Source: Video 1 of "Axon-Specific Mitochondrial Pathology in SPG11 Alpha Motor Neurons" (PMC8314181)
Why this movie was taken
It is the control recording for the axonal transport analysis; the label in the frames reads "Control". The exact control line is not stated. Motor neuron progenitors were seeded with human astrocytes on the soma side of a microfluidic chamber, and axons grew into 450 µm-long microgrooves. Cells on the soma side were infected with a lentivirus expressing MitoDsRed, which labels mitochondria (shown here in white on black). Live widefield fluorescence imaging of the proximal part of the grooves, 63x oil objective, with autofocus, about day 30 from the stem cell stage. Single panel. One frame every 5 s for about 10 min; the number at the bottom is the frame count (0 to 119). No scale bar.

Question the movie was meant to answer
Do mitochondria in control motor neuron axons move, and if so what fraction, in which direction and how fast?

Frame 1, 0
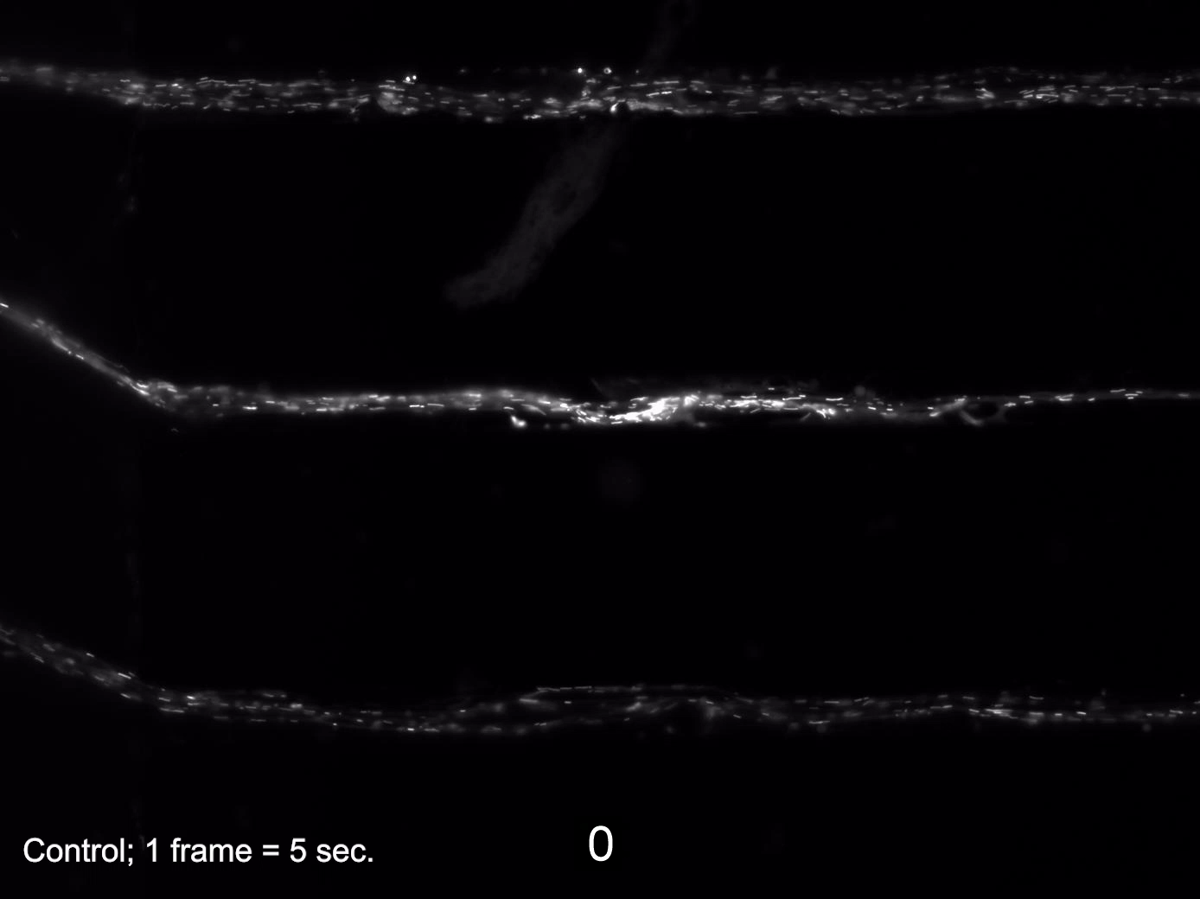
Human spinal motor neurons have sent bundles of axons through three microgrooves, and MitoDsRed reports the mitochondria of the infected cells; unlabelled axons may run alongside unseen. A motor axon needs mitochondria far from its soma for ATP supply and calcium buffering. In other neurons, kinesin-1, coupled through Miro and TRAK, carries them outward along microtubules whose plus ends point to the axon tip, while dynein brings them back. Anchors such as syntaphilin hold many in place, so a mostly stationary population with a moving minority is common. The recording will test how far these control axons follow that pattern.

At the start, all three bundles are well stocked. Most mitochondria are separate short rods lying along the axon axis, as expected of organelles confined in thin, microtubule-filled processes. The bundles bend as they enter the grooves at one end, probably the soma side, which would make movement away from it anterograde. A strand leaving the lowest bundle shows its mitochondria spaced in single file. The middle bundle holds a dense, bright patch, which could be crowded axons, clustered mitochondria or an infected cell or astrocyte process in the groove. One frame cannot separate moving from docked mitochondria.

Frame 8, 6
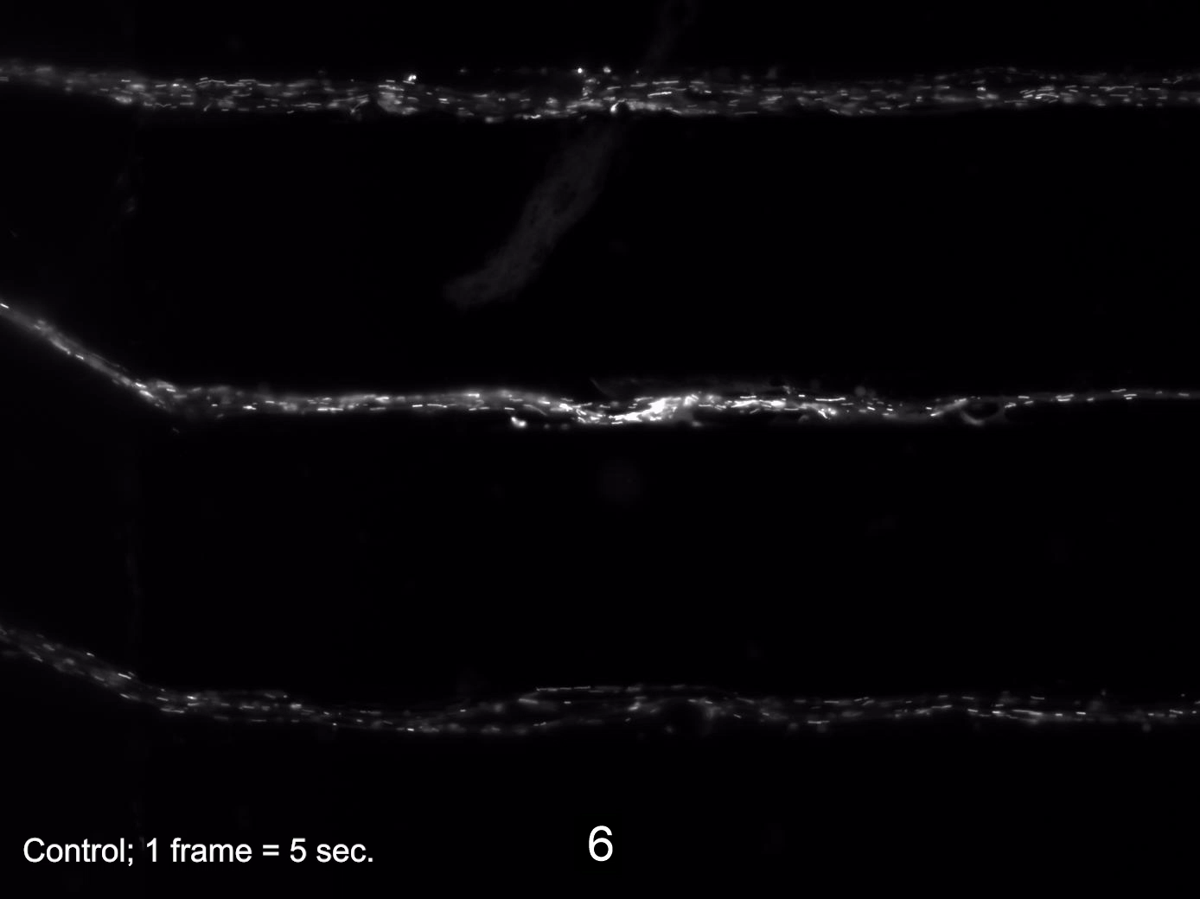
Both directions of mitochondrial transport appear in these control axons within the first 30 s, against a largely docked population. In the soma-side part of the lowest bundle, a faint rod runs steadily away from the soma end past many stationary neighbours. With no scale bar, the objective and the width of the sharpest rods put it at very roughly 0.5-1 µm/s, a speed that points to a microtubule motor, presumably kinesin-1. In the far part of the same bundle another rod travels back toward the soma side, as dynein would carry it, while a brighter one begins to creep outward.

Most rods hold their sites, including those of the top bundle and the single-file strand. The axons themselves do not drift, so the runs belong to individual organelles. Movers are easy to miss because they are dimmer than many docked rods and cross several of them between frames. The dense patch keeps its outline, which argues against a cluster in transit but does not identify it.

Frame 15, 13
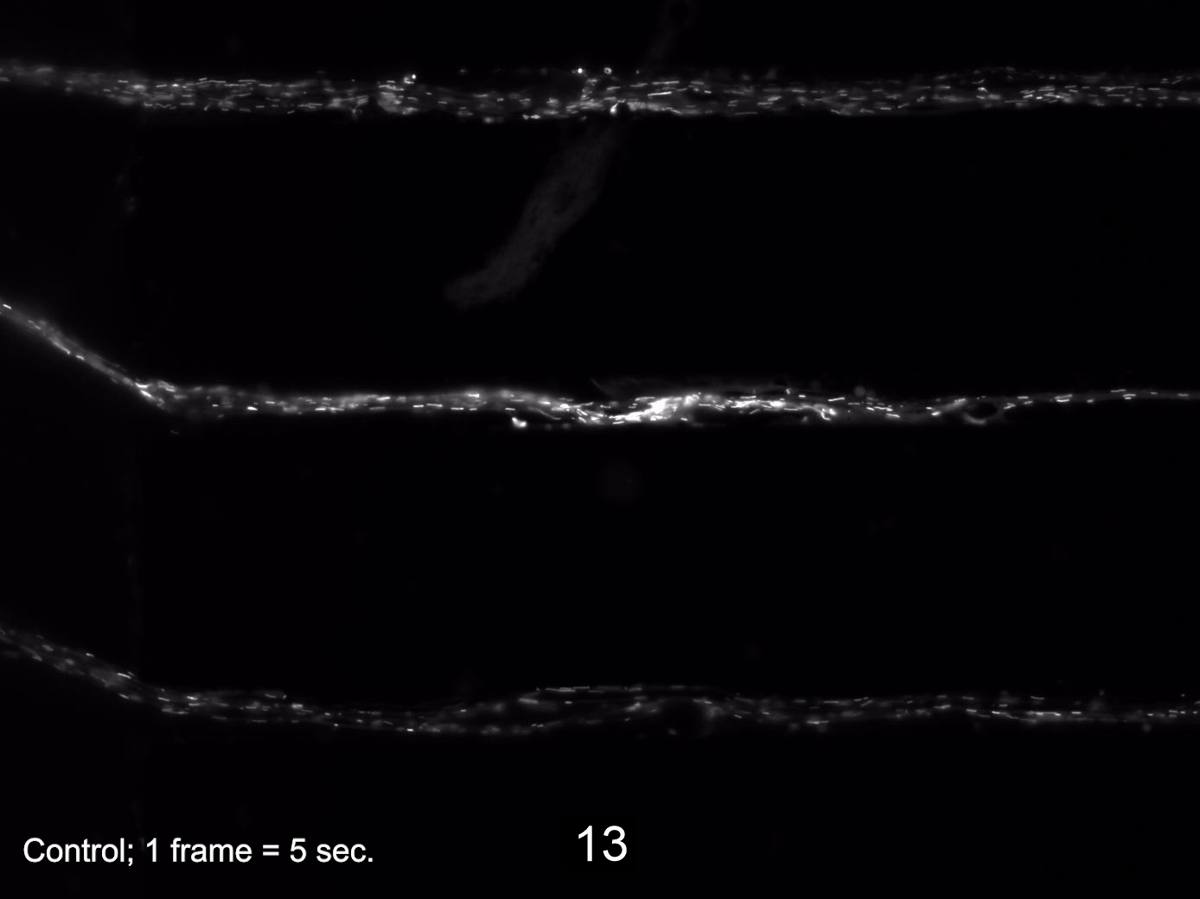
Docking still dominates in these control axons, but traffic passes through it. The fast rod in the lowest bundle continues outward until about clock 9, and the slower bright one farther along keeps advancing. On the strand beside the lowest bundle, the long mitochondrion nearest the soma side slides outward by about half its own length and comes to lie alongside the next rods, so even this orderly row is not wholly fixed. Two mitochondria abreast show that the strand holds either more than one axon or an axon wide enough for them to pass.

Just past the dense patch in the middle bundle, a mitochondrion bends into a hook without leaving, while another sets out from the same region toward the small loop. A docked organelle can therefore flex in place beside one that travels, which suggests that tethers and motors act on each organelle separately. Syntaphilin-type anchors or inactive motor adaptors could hold the rest; MitoDsRed cannot tell which. The dense patch persists.

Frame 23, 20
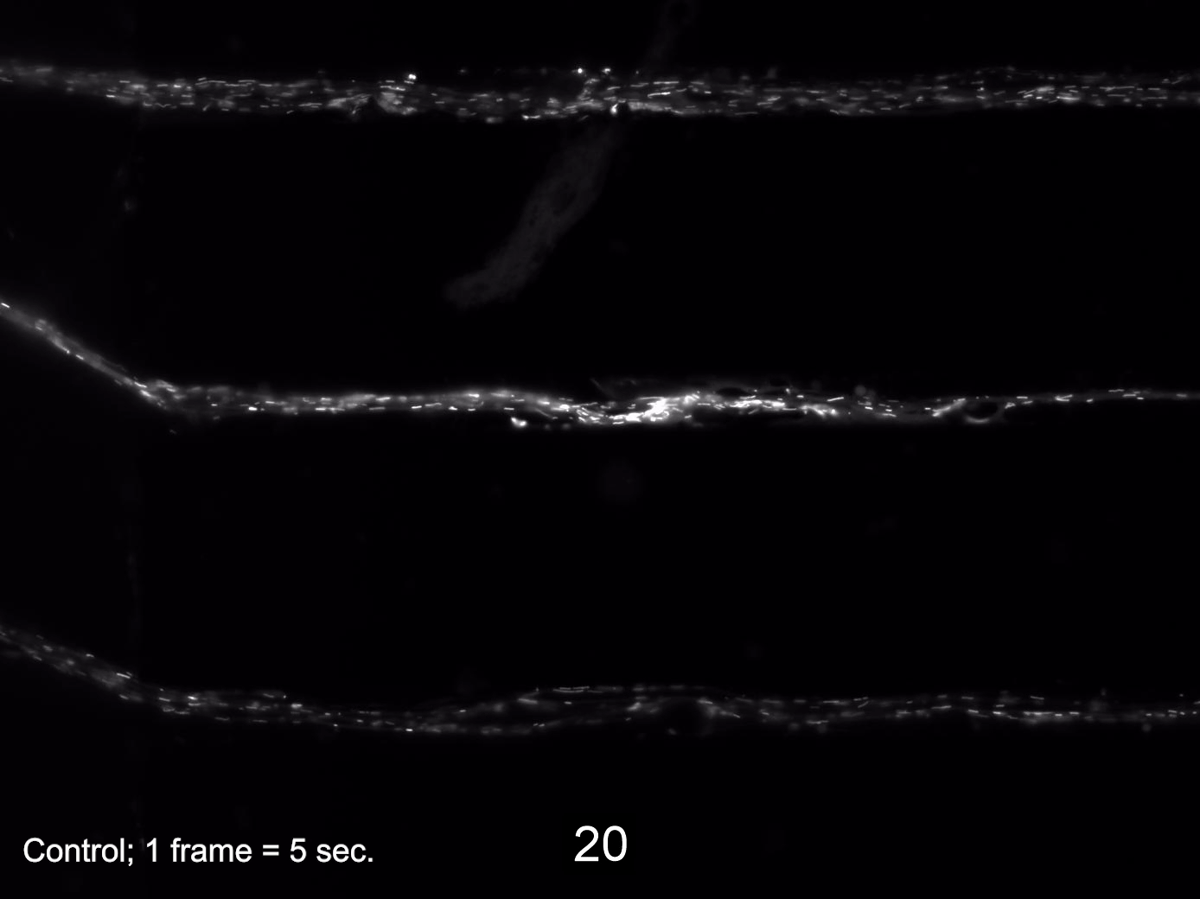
A mitochondrion now completes a clear outward run in the middle bundle. It leaves the region beyond the dense patch, crosses the sparse stretch as a single rod, and by clock 19 to 20 merges with the slanted group on the near side of the small loop, probably where axons split and rejoin. That arrival is why the near side becomes more prominent. Its pace, a few tenths of a µm/s at most, is slower than the quickest rod seen in the lowest bundle.

Other rods travel too. In the far part of the top bundle one starts outward from clock 14, a faint one passes outward along the far half of the single-file strand, and one in the top bundle heads back toward the soma side. Just past the dense patch, the hook straightens again; there one flexible mitochondrion has bent and unbent rather than travelled. The long rod at the soma end of the strand has stopped in its new overlapping position. Most landmarks have persisted for 100 s, so the runs belong to a minority moving among long-docked neighbours.

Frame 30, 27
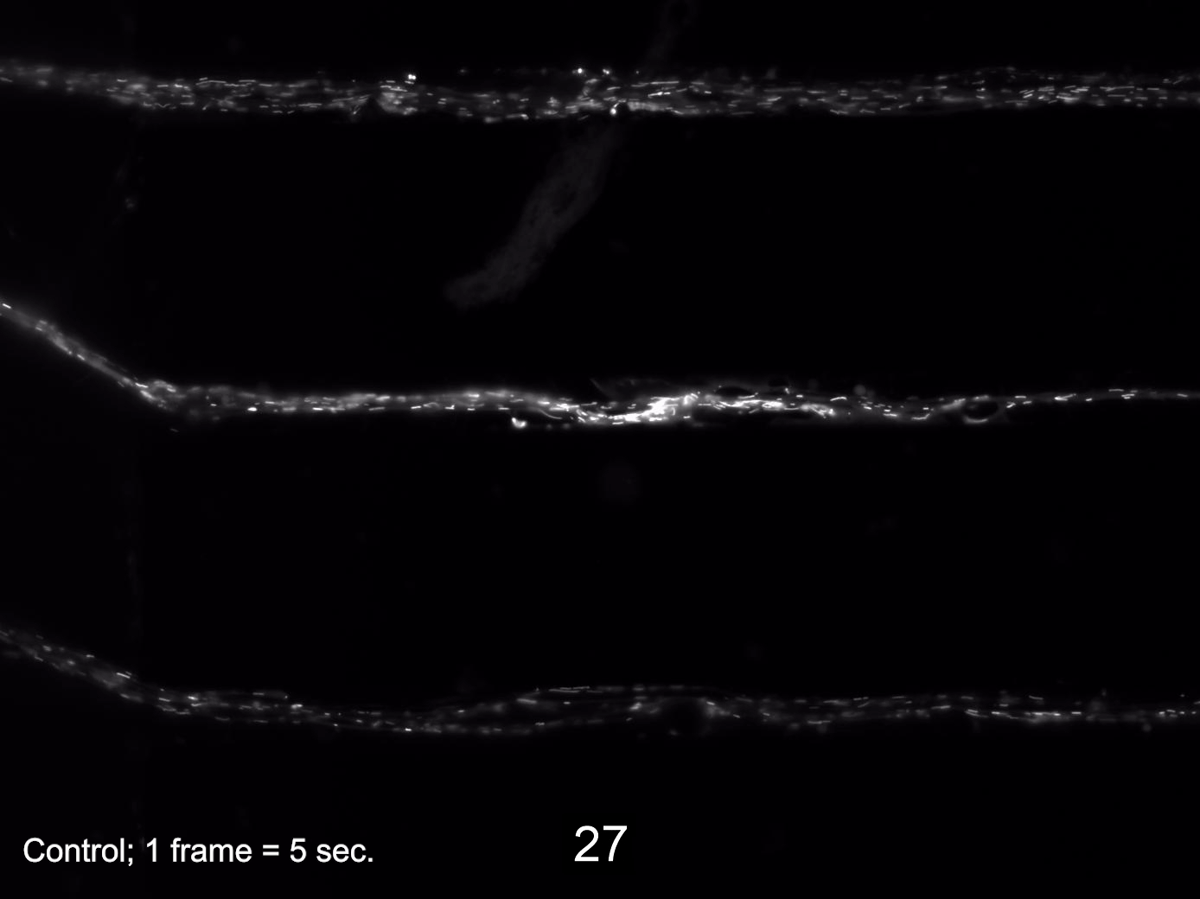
The small loop now carries mitochondria both ways. A rod detaches from the slanted group on its near side at about clock 23 and moves back toward the dense patch; this retreating, bent mitochondrion is the curved group seen just before the loop at clock 27. At clock 25 another rod comes into view on the loop's upper arm and slides along it away from the soma side, which is why the rim looks more complete. The lower-arm mitochondrion stays where it was, so the two arms behave independently. Two rods leaving one cluster in opposite directions suggest that each organelle engages its own motors, probably dynein and kinesin.

Elsewhere, the rod in the far part of the top bundle continues outward and another crosses the lowest bundle the same way, while one near the soma end of the top bundle runs inward. Most mitochondria still hold their sites at 135 s, so this traffic is a moving minority in a docked population.

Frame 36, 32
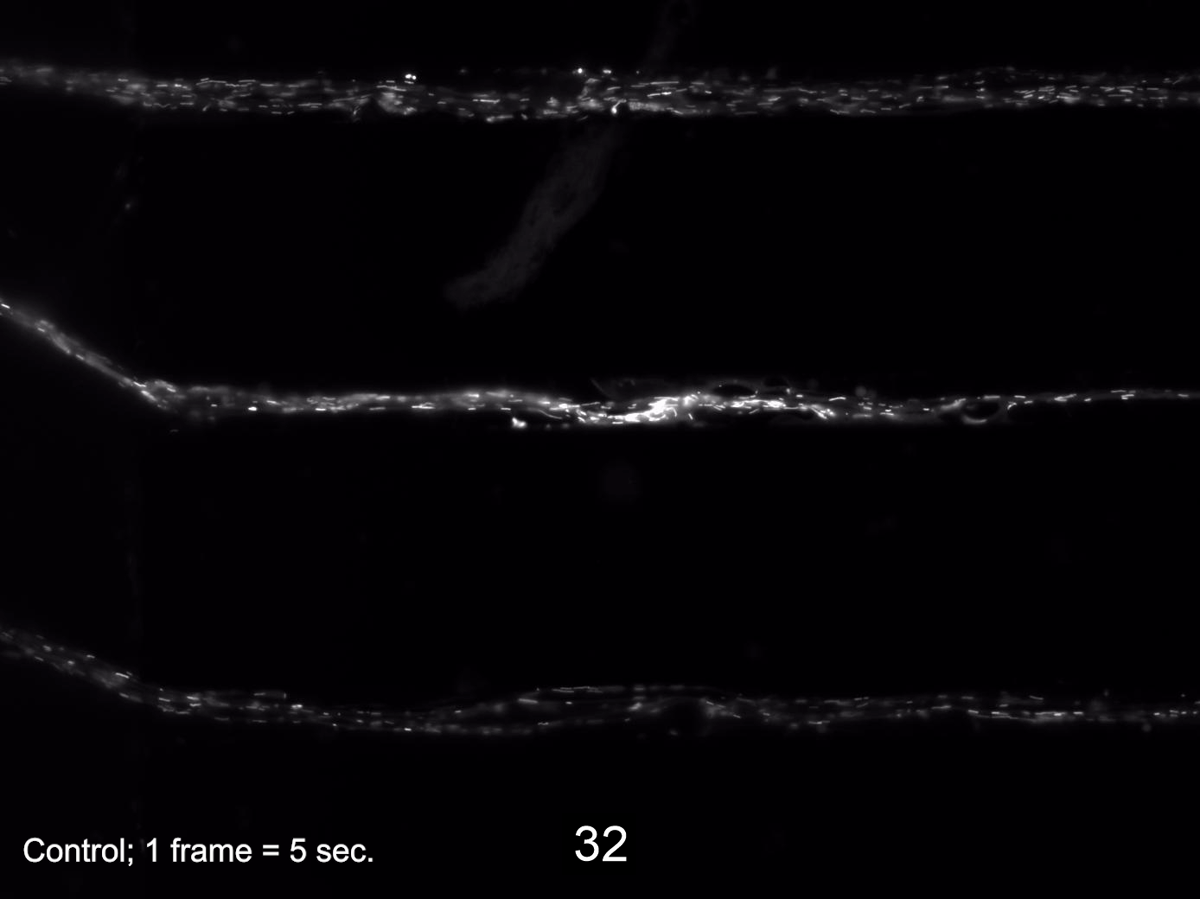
Directed transport explains the changes at the small loop over these 25 s. The bent mitochondrion that left its near side keeps moving back toward the dense patch and has left the stretch before the loop by about clock 31, so that stretch shows fewer rods because one has run inward. The rod on the upper arm slides steadily outward, while the lower-arm mitochondrion stays. Inward and outward movement a few micrometres apart, beside a docked organelle, favours control at the level of the single mitochondrion, such as tethers or motor engagement, over a global halt in transport.

A second outward rod starts in the lowest bundle at about clock 29 and follows the single-file strand, slipping past its docked rods without displacing them. In the soma-side half of the middle bundle, a mitochondrion begins to run back toward the cell bodies. The top bundle's landmarks hold through 160 s.

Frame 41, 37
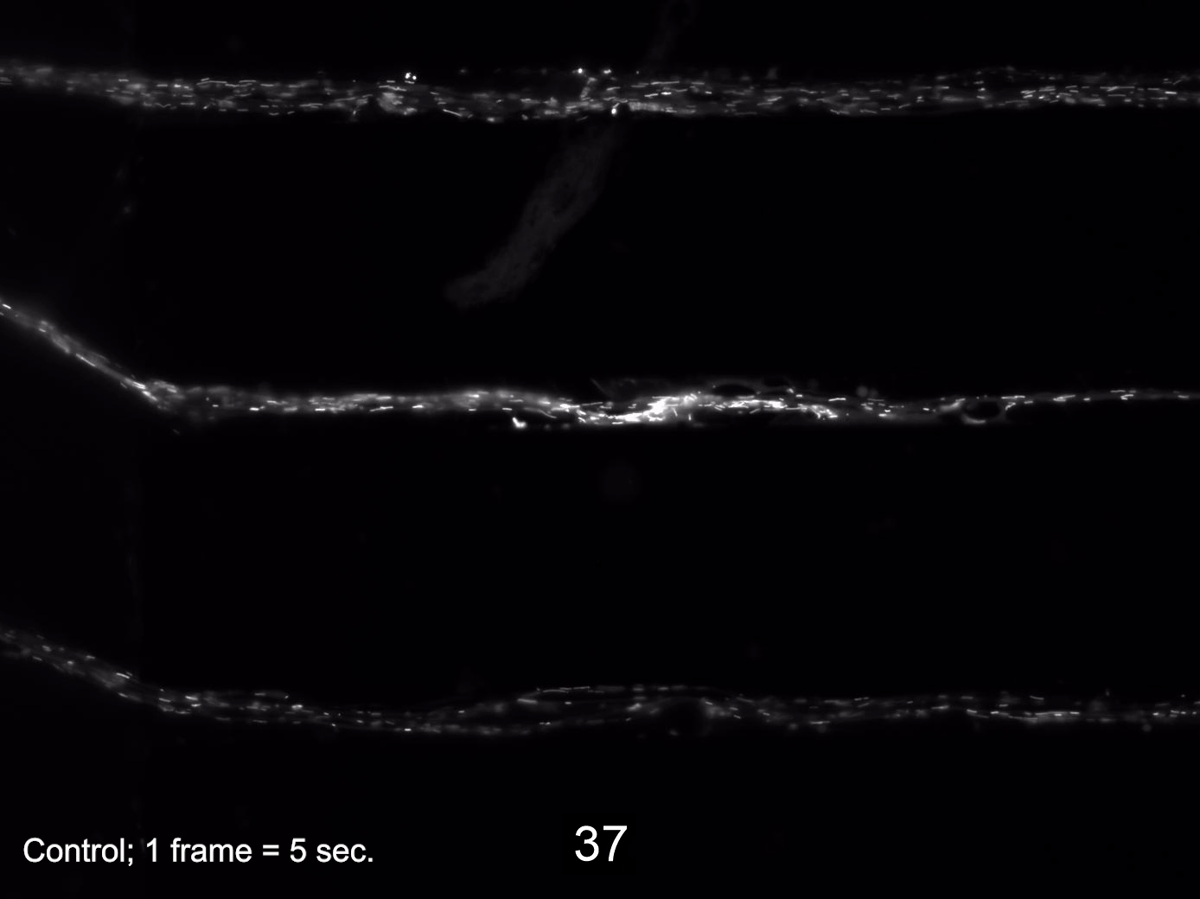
The control axons show several runs at once. The mitochondrion on the loop's upper arm reaches the far end between clocks 34 and 37 and draws level with a resident rod on the thin axons beyond, so it has passed the loop and continues outward. The loop itself changes little; the lower-arm mitochondrion and the curved one at the far junction stay in place.

Along the single-file strand, an outward rod passes one docked mitochondrion after another at roughly 0.3-0.6 µm/s, and the docked rods keep their spacing as it goes by. That is strong evidence that the stationary ones are held or have inactive motors, since their neighbour finds the way open. In the soma-side half of the middle bundle, two mitochondria run inward: one that had been creeping back now makes a quick dash, and another heads for the groove entrance. A new outward rod also enters the soma end of the top bundle. Most sites are still occupied as before at 185 s.

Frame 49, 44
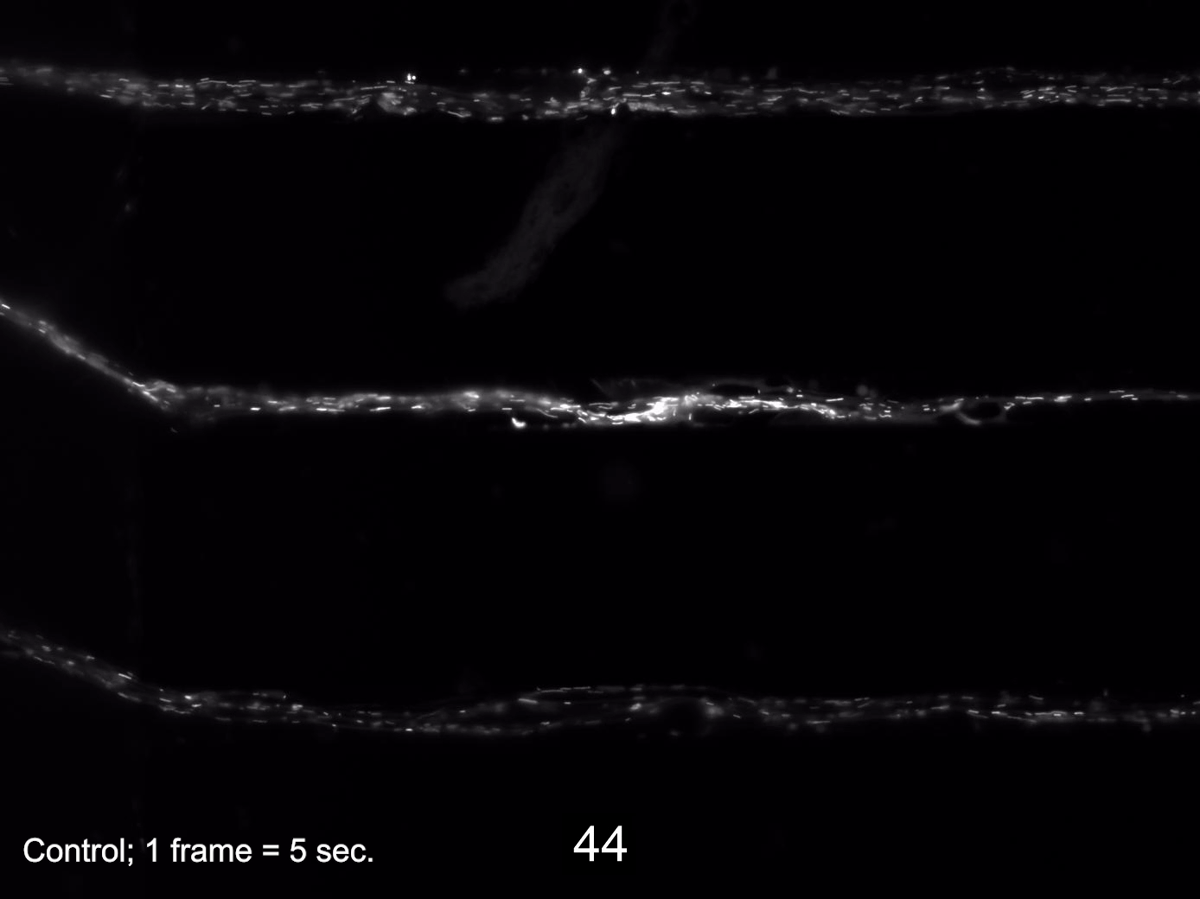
Outward traffic is now obvious in all three bundles. The mitochondrion that crossed the small loop advances along the thin axons beyond it, drawing out past a resident rod. The one on the single-file strand leaves its far end at about clock 39 and rejoins the lowest bundle, still moving. In the top bundle, one rod travels inside the soma end while another advances near the middle of the groove, and an earlier one runs on toward the far edge of the view. In the middle bundle, the inward-moving mitochondrion reaches the groove entrance by clock 40, so delivery toward the axon end and return toward the soma run side by side.

Docking is still the commoner state. The strand rods, dense patch and most top-bundle landmarks have held for about 220 s, and the lower-arm mitochondrion of the loop stays put. The slanted group before the loop is a resident cluster that movers join and leave; its small changes of shape alone would not prove a run.

